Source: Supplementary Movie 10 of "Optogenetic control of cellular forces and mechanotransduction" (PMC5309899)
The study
The authors use blue light to move the catalytic domain of a RhoA activator (optoGEF-RhoA, fused to CRY2-mCherry) within cultured MDCK cells, and examine cell mechanics and signalling. CRY2 binds CIBN under blue light; here CIBN is anchored at the plasma membrane (CIBN-GFP-CAAX).

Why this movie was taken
It follows the transcriptional regulator YAP during light activation. MDCK cells express iRFP-YAP, CIBN-GFP-CAAX and optoGEF-RhoA. Left: iRFP-YAP signal in greyscale (brighter means more YAP), with two square insets enlarging the boxed nuclei. Right: nuclear YAP over time, normalized to the first three time points, for the nucleus in the upper left inset; the whole curve is always drawn and a black dot appears to mark the current time. A blue disc means blue light is on. Activation routine: 7.5 min imaging only, then 52.5 min imaging with one pulse every 45 s; periods are separated by 60 min without activating light. Printed clock: 0.75 to 180 min, about 45 s per frame. Scale bar 20 µm.

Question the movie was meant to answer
Does YAP signal in the nucleus change, or not, as blue light is switched on and off?

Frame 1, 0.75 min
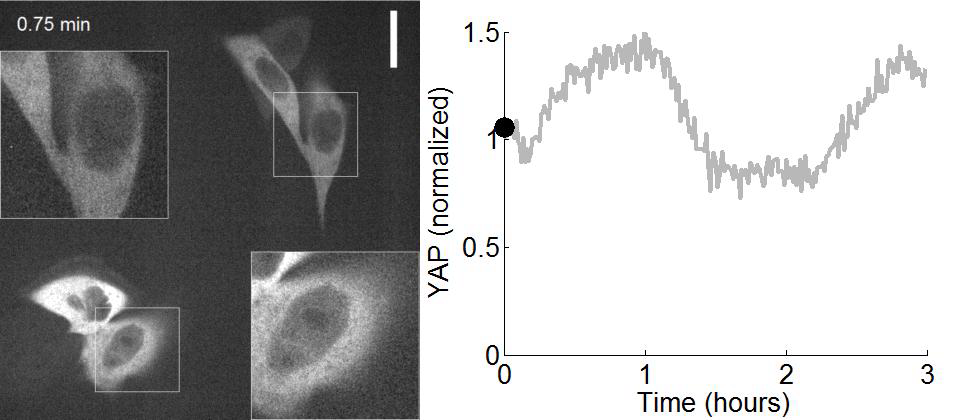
YAP is a transcriptional co-activator that shuttles between cytoplasm and nucleus, where it works with TEAD factors to drive growth genes. In other work, LATS kinases phosphorylate YAP and favour its retention in the cytoplasm by 14-3-3 proteins, while RhoA, acting through ROCK, formins and actomyosin tension, promotes its nuclear entry. These MDCK cells let that input be switched by light: blue light should make CRY2 bind CIBN at the plasma membrane, bringing the RhoA activator's catalytic domain close to membrane-bound RhoA. In the dark the pair should separate and the extra RhoA activation fade. The experiment asks whether nuclear YAP follows this switch, and how quickly.

For now the cells are in the imaging-only baseline, with no blue disc shown. YAP is mostly cytoplasmic: both enlarged nuclei are dimmer than the cytoplasm around them, though not empty, so nuclear export or cytoplasmic retention outweighs import. In the lower nucleus, darker patches are probably nucleoli that hold little YAP. The cells sit in small, sparse groups, one tapering to a thin tail, and their overall iRFP-YAP differs widely, probably because of unequal expression. Each nucleus is therefore best compared with its own baseline, as the plotted, normalized value near 1 does.

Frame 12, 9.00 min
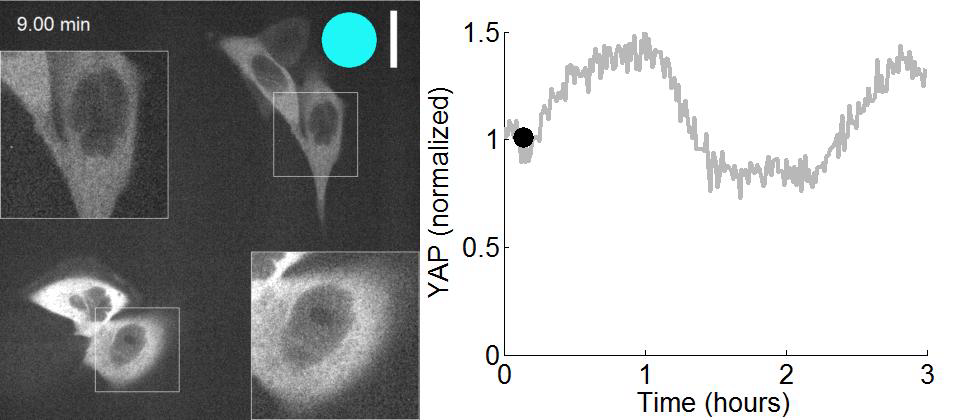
Light activation has just begun, and YAP has not accumulated. Through the dark baseline the tracked nucleus fluctuates between about 0.99 and 1.09 with no trend, so import and export were balanced. In the first two lit readings it gives 0.90 and then 1.02, which is no rise and perhaps a small dip; both enlarged nuclei remain dimmer than their cytoplasm.

The upper cells shift abruptly between the first and second lit readings: the tracked nucleus becomes less smoothly oval and the gap beside its neighbour becomes less distinct. The lower cells show no such step, so a field-wide focus jump is unlikely, and RhoA-driven contraction through ROCK and myosin II is a reasonable guess. In other optogenetically activated cells, traction rises within about 2 min of a RhoA pulse (PMC9989885). Myosin is not imaged here, however, and one small step at light onset could be coincidence.

The lower boxed cell's rounding is not a light response: it draws in its lower corner and its nucleus shortens during the dark baseline. A dim, thin margin also already surrounds the brightest cell before the light, so these cells were moving and spreading spontaneously.

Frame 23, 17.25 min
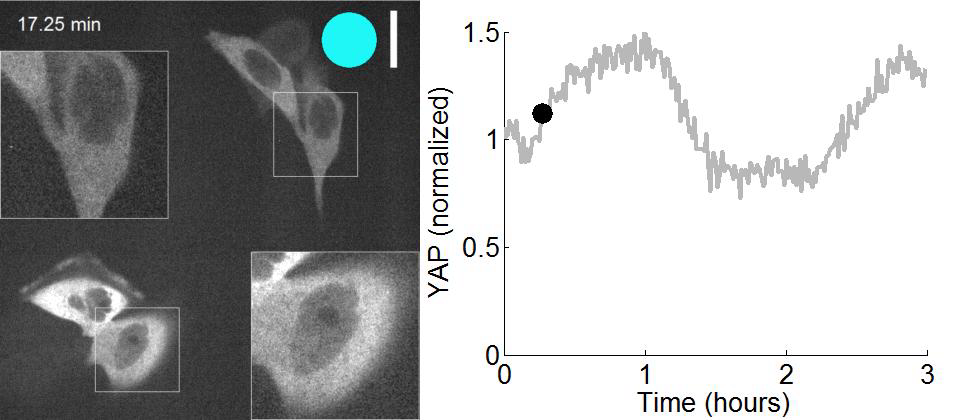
Nuclear YAP turns upward about 4 min into the light and clears its dark range by about 8 min. The tracked nucleus dips as the light comes on, to 0.90-0.96 in most readings up to 12 min, recovers to about 1.0, then steps to 1.13 at 16.5 and again at 17.25 min, so this is probably a real onset. Its contrast with the cytoplasm has softened, although both boxed nuclei remain dimmer than their cytoplasm.

Transport itself is unlikely to set this delay: in fibroblasts YAP crosses the nuclear envelope with rate constants of about 0.01-0.05 per second, so its distribution can shift within minutes (PMC6035388). The slow step is more likely upstream, as RhoA builds actomyosin tension and YAP's phosphorylation or export changes. The early dip could be a brief export, but cell movement could produce it too.

The brightest cell responds to the light at least as early. Its faint pre-existing margin begins to brighten and widen about 2 min after light onset and is now a clear, ruffled fringe. The tracked cell's tail shortens further, continuing a retraction that began in the dark, and its nucleus is smooth again, so the deformation at light onset was transient.

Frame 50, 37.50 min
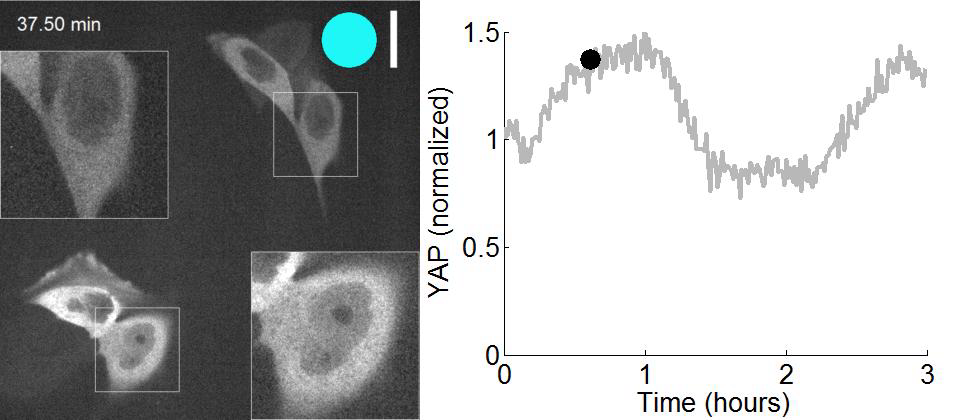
Sustained light activation is shifting YAP toward the nucleus in both boxed cells. In the tracked nucleus YAP climbs from 1.13 to about 1.35 by 28 min, then more slowly and noisily to about 1.38, well above its dark range. The slowing suggests import and export are nearing a new balance.

The lower boxed nucleus supports this independently: its nucleoplasm rises from a little over half to about 0.7 of the cytoplasmic signal, while the presumed nucleoli stay low and stand out as distinct dark spots. YAP is therefore filling the nucleoplasm, but both nuclei are still dimmer than their cytoplasm, so redistribution is partial. Weaker export could account for this as well as faster import; in fibroblasts actomyosin raises nuclear YAP mainly by suppressing export (PMC6035388). The tracked cell's unboxed neighbour shows no such filling, so cells differ in their response, perhaps through unequal optoGEF levels.

The tracked cell changes shape little during this rise, which makes focus or deformation a less likely explanation. The brightest cell spreads its ruffled fringe into a broader, dim sheet.

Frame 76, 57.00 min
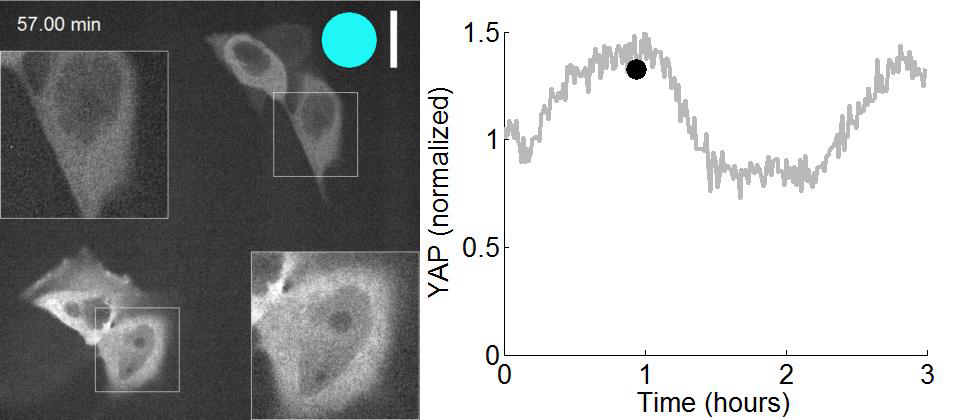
Import and export of YAP are now close to a new balance under continued light. The tracked nucleus averages about 1.4 from 44 min onward, with no slope over the last 15 min; its readings scatter between about 1.32 and 1.49, so the present 1.33 is noise, not export. RhoA input probably holds YAP in this shifted state because the pulses arrive every 45 s, while in a companion recording of these cells membrane recruitment takes about 3 min to fall by half. In both boxed cells the nucleus remains dimmer than its cytoplasm, so YAP is still shared between compartments.

The cells keep remodelling during this plateau. The brightest cell's sheet reaches its brightest near 43 min and stays widely spread as its thick body loses brightness, so cytoplasm has flowed into the margin. The tracked cell's tail shortens, its neighbour draws its body back, leaving a thin strand, and the lower boxed nucleus becomes wedge-shaped. Sustained actomyosin tension could explain the retractions, but the tail was already withdrawing in the dark, so ordinary migration contributes. Nuclear YAP stays level despite these changes, so shape alone does not set its reading.

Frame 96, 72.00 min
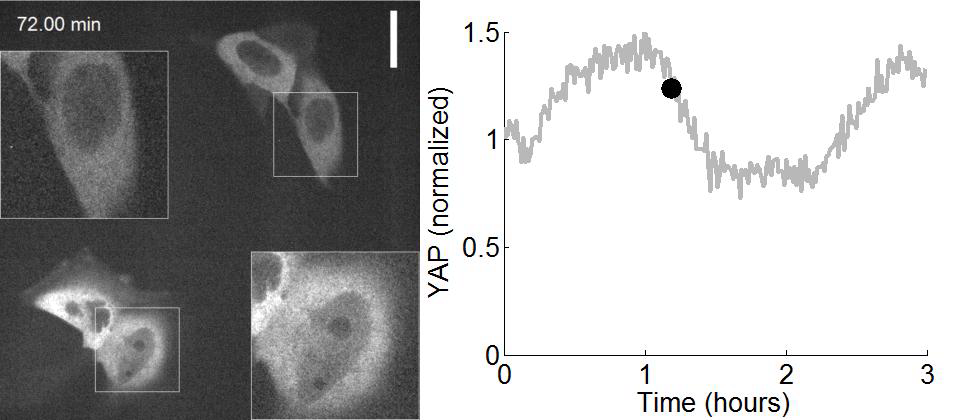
Nuclear YAP is falling after the blue light goes off, so the shift depends on continued activation. The last lit reading is at 60 min, yet the tracked nucleus holds near 1.4 until about 67-68 min, then declines to 1.24 now, below its plateau noise. Its boundary with the brighter cytoplasm also sharpens, as expected if export again exceeds import.

The hold of about 7 min has a plausible source. In a companion recording of the same tool, the activator's membrane signal falls by half in about 3 min after light and is nearly gone by 6-7 min. RhoA activity and tension must then fade, and YAP must be exported. Photobleaching alone would not readily explain a decline that begins after a plateau.

The brightest cell reverses at nearly the same moment: from about 65 min its marginal sheet dims, losing about half its signal by now, so this margin also depends on light. The tracked cell's tail keeps shortening and its neighbour grows broader; retraction continuing in the dark does not track the light and may reflect migration or residual tension.

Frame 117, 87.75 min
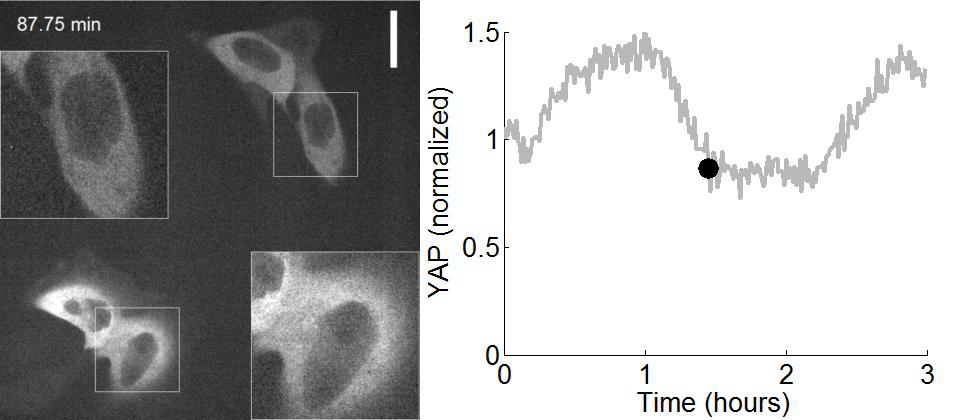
YAP is leaving both boxed nuclei faster than it enters, so the light-driven shift reverses fully. In the tracked nucleus it falls almost steadily from 1.24, crosses its starting value between about 81 and 82.5 min, and reaches about 0.87 now. The fall, about 0.023 per minute, is at least as fast as the earlier rise. The cytoplasm beside it stays bright as the nucleus darkens, which favours net export over bleaching. In the lower nucleus the nucleoplasm drops from about 0.6 or more of the cytoplasmic signal to under 0.4, and the presumed nucleoli fade into it because the nucleoplasm has lost YAP.

With RhoA input gone, export and cytoplasmic retention have probably regained the upper hand, perhaps through LATS phosphorylation. Ending below baseline could mean that tension undershoots after prolonged activation, although a change in cell thickness could also lower the reading.

The brightest cell's sheet has faded to its faint pre-light level, so it relaxes in parallel with YAP. The tracked cell's tail is now a blunt end, its neighbour extends a pointed end, and the lower boxed cell's edge becomes notched beside the brightest cell; relaxation or ordinary migration could produce these.

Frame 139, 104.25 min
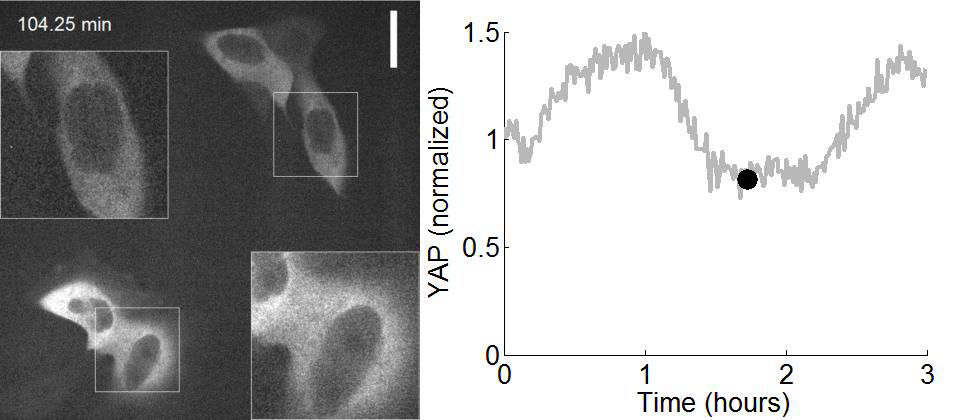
YAP has settled into a low-nuclear steady state in the dark, with import and export balanced again. The tracked nucleus scatters mostly between about 0.76 and 0.95 around a flat mean near 0.86. Its drop to 0.73 at 101 min lasts one reading, so it is noise rather than a further burst of export. Both boxed nuclei stay clearly darker than their cytoplasm, consistent with retention and export dominating once RhoA input has decayed.

The level remains about 15% below the starting value. Bleaching is a weak explanation, because the level is flat and the cytoplasm beside the nucleus is about as bright as before the light; altered cell thickness could still contribute. A lasting drop in tension is possible, but tension is not measured, and fibroblasts given one brief RhoA pulse returned to their starting traction (PMC9989885).

The tracked cell's trailing end, blunt at 88 min, draws out again into a pointed tail, while its neighbour pulls in its far tip. Renewed elongation fits lower contractility after light, but ordinary migration could produce it too. Nuclear YAP stays level meanwhile, so it is not simply following cell outline.

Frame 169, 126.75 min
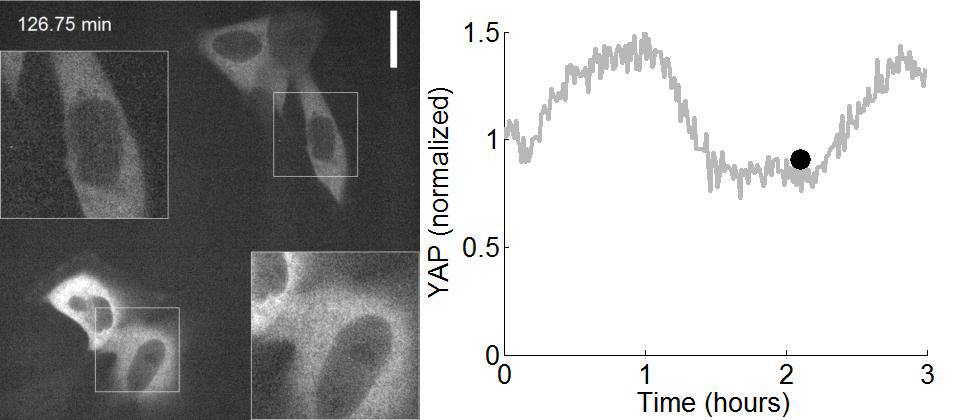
YAP holds its low-nuclear steady state through the rest of the dark hour, with import and export still balanced. The tracked nucleus scatters between about 0.79 and 0.93 without a trend, and the current 0.91 lies within that noise. No blue disc is shown, so the reading is not yet a response to new light. Holding this level for about 40 min argues against continuing fast bleaching and suggests the light-driven RhoA input has fully decayed. Both boxed nuclei remain darker than their cytoplasm, as expected if retention and export still dominate.

The cells keep changing shape around this stable YAP level. The tracked cell grows longer and slimmer with a drawn-out tail, and its cytoplasm becomes brighter, probably because the narrowing cell is thicker, yet its nucleus does not brighten. Its neighbour broadens into a triangle. Low contractility could permit such spreading, but migration alone could too. The tracked nucleus again looks irregular, now in the dark, so irregular nuclear outlines here are not specific to RhoA activation. The brightest cell's margin stays at its faint, unlit level throughout.

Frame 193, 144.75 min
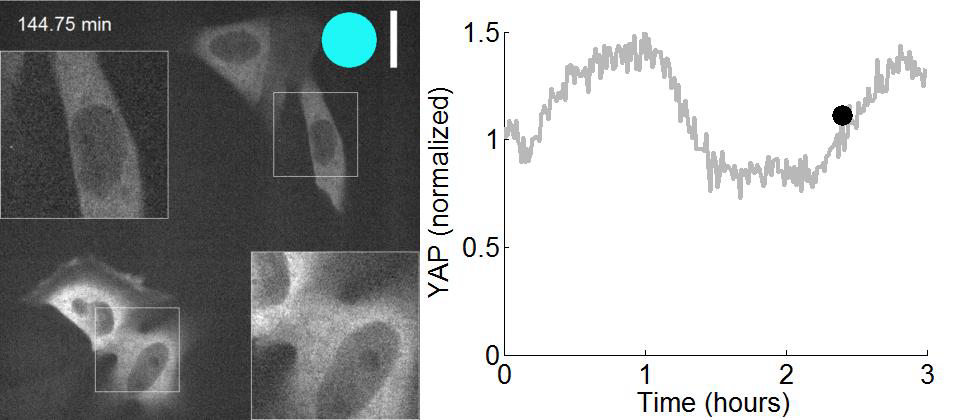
Renewed blue light is moving YAP back into the nucleus, so the switch works a second time in the same cell. The tracked nucleus stays within its dark range for the first 6 min or so of light, then rises steadily to about 1.0; the single reading of 1.11 now sits above that trend. The delay is close to the 4-7 min seen when light first came on and went off, suggesting the same upstream steps between RhoA and YAP transport. Its contrast with the cytoplasm softens, and the lower nucleus's presumed nucleolus, faint in the dark, becomes more distinct, as expected if the nucleoplasm is beginning to refill. Bleaching cannot explain a rise.

The brightest cell's margin responds at about the same time or slightly before. From about 131 to 133 min its faint border gains a ruffled edge, which then keeps brightening. The same margin grew in the first light period and faded in the dark, so it is probably linked to the activator, perhaps through formin-driven actin or cortical contraction. The lower boxed cell's upper margin draws inward. The tracked cell keeps its elongated shape, so nuclear accumulation does not require gross shortening.

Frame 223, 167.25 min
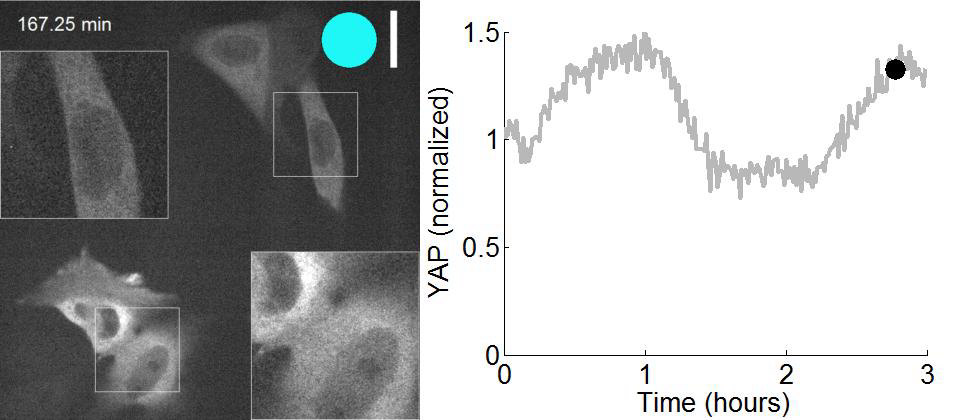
Sustained light is carrying YAP toward the same partly nuclear balance as in the first cycle. In the tracked nucleus YAP climbs almost linearly, about 0.015 per minute, to about 1.33; the readings of 1.38 at 160 min and 1.23 at 163.5 min are scatter around that climb. This nears the level of the first plateau, although the cell started lower and rose more gradually. The signalling route therefore remains responsive, and irreversible damage or loss of YAP is unlikely to explain the earlier fall. The lower nucleus rises from under 0.4 to nearly 0.6 of its cytoplasmic signal and keeps its dark presumed nucleolus, so the nucleoplasm is again filling.

The tracked cell's unboxed neighbour now also gains nuclear YAP, having shown no rise in the first light period. Responsiveness can therefore change within one cell, perhaps because it has since spread into a broad triangle.

The brightest cell expands its ruffled margin into a broad, pointed sheet that YAP-containing cytoplasm enters. Contraction may push cytoplasm outward, but in other cells high levels of a recruited RhoA activator, ARHGEF11, drive protrusion through Cdc42 (PMC12113259). The tracked cell barely changes shape, so its YAP rise does not depend on such spreading.

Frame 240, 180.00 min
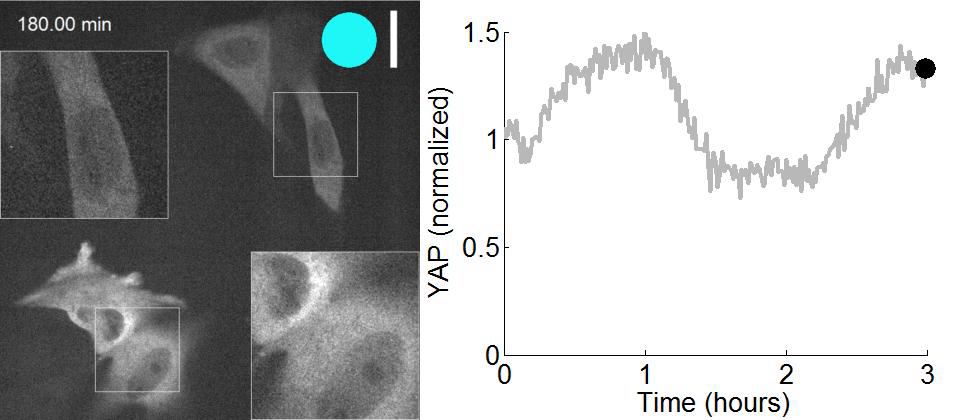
Nuclear YAP levels off under continued light, so import and export approach a second balance near that of the first cycle. In the tracked nucleus YAP peaks at about 1.44 at 169.5 min, then averages 1.33, within the lower part of the first plateau's scatter around 1.4. With the disc still on, this small decline could be noise, slight signal loss or mild adaptation of the RhoA pathway; the movie ends too soon to tell. The cytoplasm beside the nucleus has dimmed, so the nucleus stands at least as close to it as in the first plateau. The tracked, neighbouring and lower boxed nuclei all remain dimmer than their cytoplasm, so the shift is again partial.

The brightest cell keeps remodelling: its upper protrusion becomes knobbed and its lateral tip lengthens, while its lobed nuclear area stays at about half the brightness of the cytoplasm around it. Cells therefore probably differ in their YAP balance, perhaps through unequal optoGEF or YAP expression.

Across both cycles, nuclear YAP turns upward about 4-6 min after blue light starts and downward about 7 min after it ends. This supports reversible RhoA-driven control, although tension and LATS activity were not imaged.

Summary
In these MDCK cells, blue light should recruit optoGEF-RhoA to membrane CIBN and activate RhoA. RhoA probably raises actomyosin tension and shifts YAP's balance between nucleus and cytoplasm, by slowing export, easing cytoplasmic retention or both. In the dark baseline, YAP is mostly cytoplasmic and the tracked nucleus stays near 1. Light runs from about 8 to 60 min. After a brief dip to about 0.9, nuclear YAP turns upward near 12 min, clears its dark range by 16.5 min, reaches 1.38 by 37.5 min and plateaus around 1.4. It holds until about 67 min, then falls to about 0.86 by 88 min and stays there. The second light period, from 127.5 min, raises YAP from about 133 min to 1.3–1.4 by 167–180 min. The lags of about 4–7 min exceed what nuclear transport alone should need (PMC6035388), suggesting slower steps between RhoA and YAP. YAP is redistributed only partly, and cells change shape throughout without nuclear YAP simply following their outline.

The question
Yes: nuclear YAP rises when blue light is on and falls when it is off, with a lag of about 4–7 min. The tracked nucleus shows two rises and one fall. The lower boxed nucleus agrees: its nucleoplasm goes from a little over half of the cytoplasmic signal to about 0.7 at 37.5 min, under 0.4 by 87.75 min, and nearly 0.6 by 180 min. The tracked cell's unboxed neighbour shows a rise only in the second light period, so the response is not uniform. Repetition and recovery argue against bleaching. Cell thickness or focus could affect absolute values, and the movie alone cannot prove that RhoA is the cause. A companion movie helps: when light sends the same activator to mitochondria instead, nuclear YAP falls during light and recovers afterwards, so blue light itself does not push YAP into the nucleus.

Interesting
The brightest cell has a faint margin from the start, which grows into a ruffled sheet in both light periods and fades back to that faint level in the dark. It changes about when YAP does, or slightly before. I am confident of the timing in this one cell, unsure of the cause. RhoA may drive edge actin, or a highly expressed activator may drive protrusion through Cdc42, as reported for ARHGEF11 in other cells (PMC12113259). Cdc42 and RhoA sensors, optoGEF levels per cell, and light without optoGEF would test this.

Nuclear YAP settles about 15% below its start after the first light period while the cytoplasm beside it does not dim. This could reflect reduced tension or lasting feedback; bleaching is less likely, but cell thickness remains possible and confidence is low. A volume marker, traction measurements and never-activated cells would separate these.

The neighbour's nucleus shows no rise in the first light period and then fills in the second, after the cell has spread into a triangle. Spreading may sensitise YAP to RhoA, or flattening may only make the nucleus look closer to its cytoplasm, although the nuclear signal itself also rises. Plotting each cell's response against spread area and optoGEF level would help.

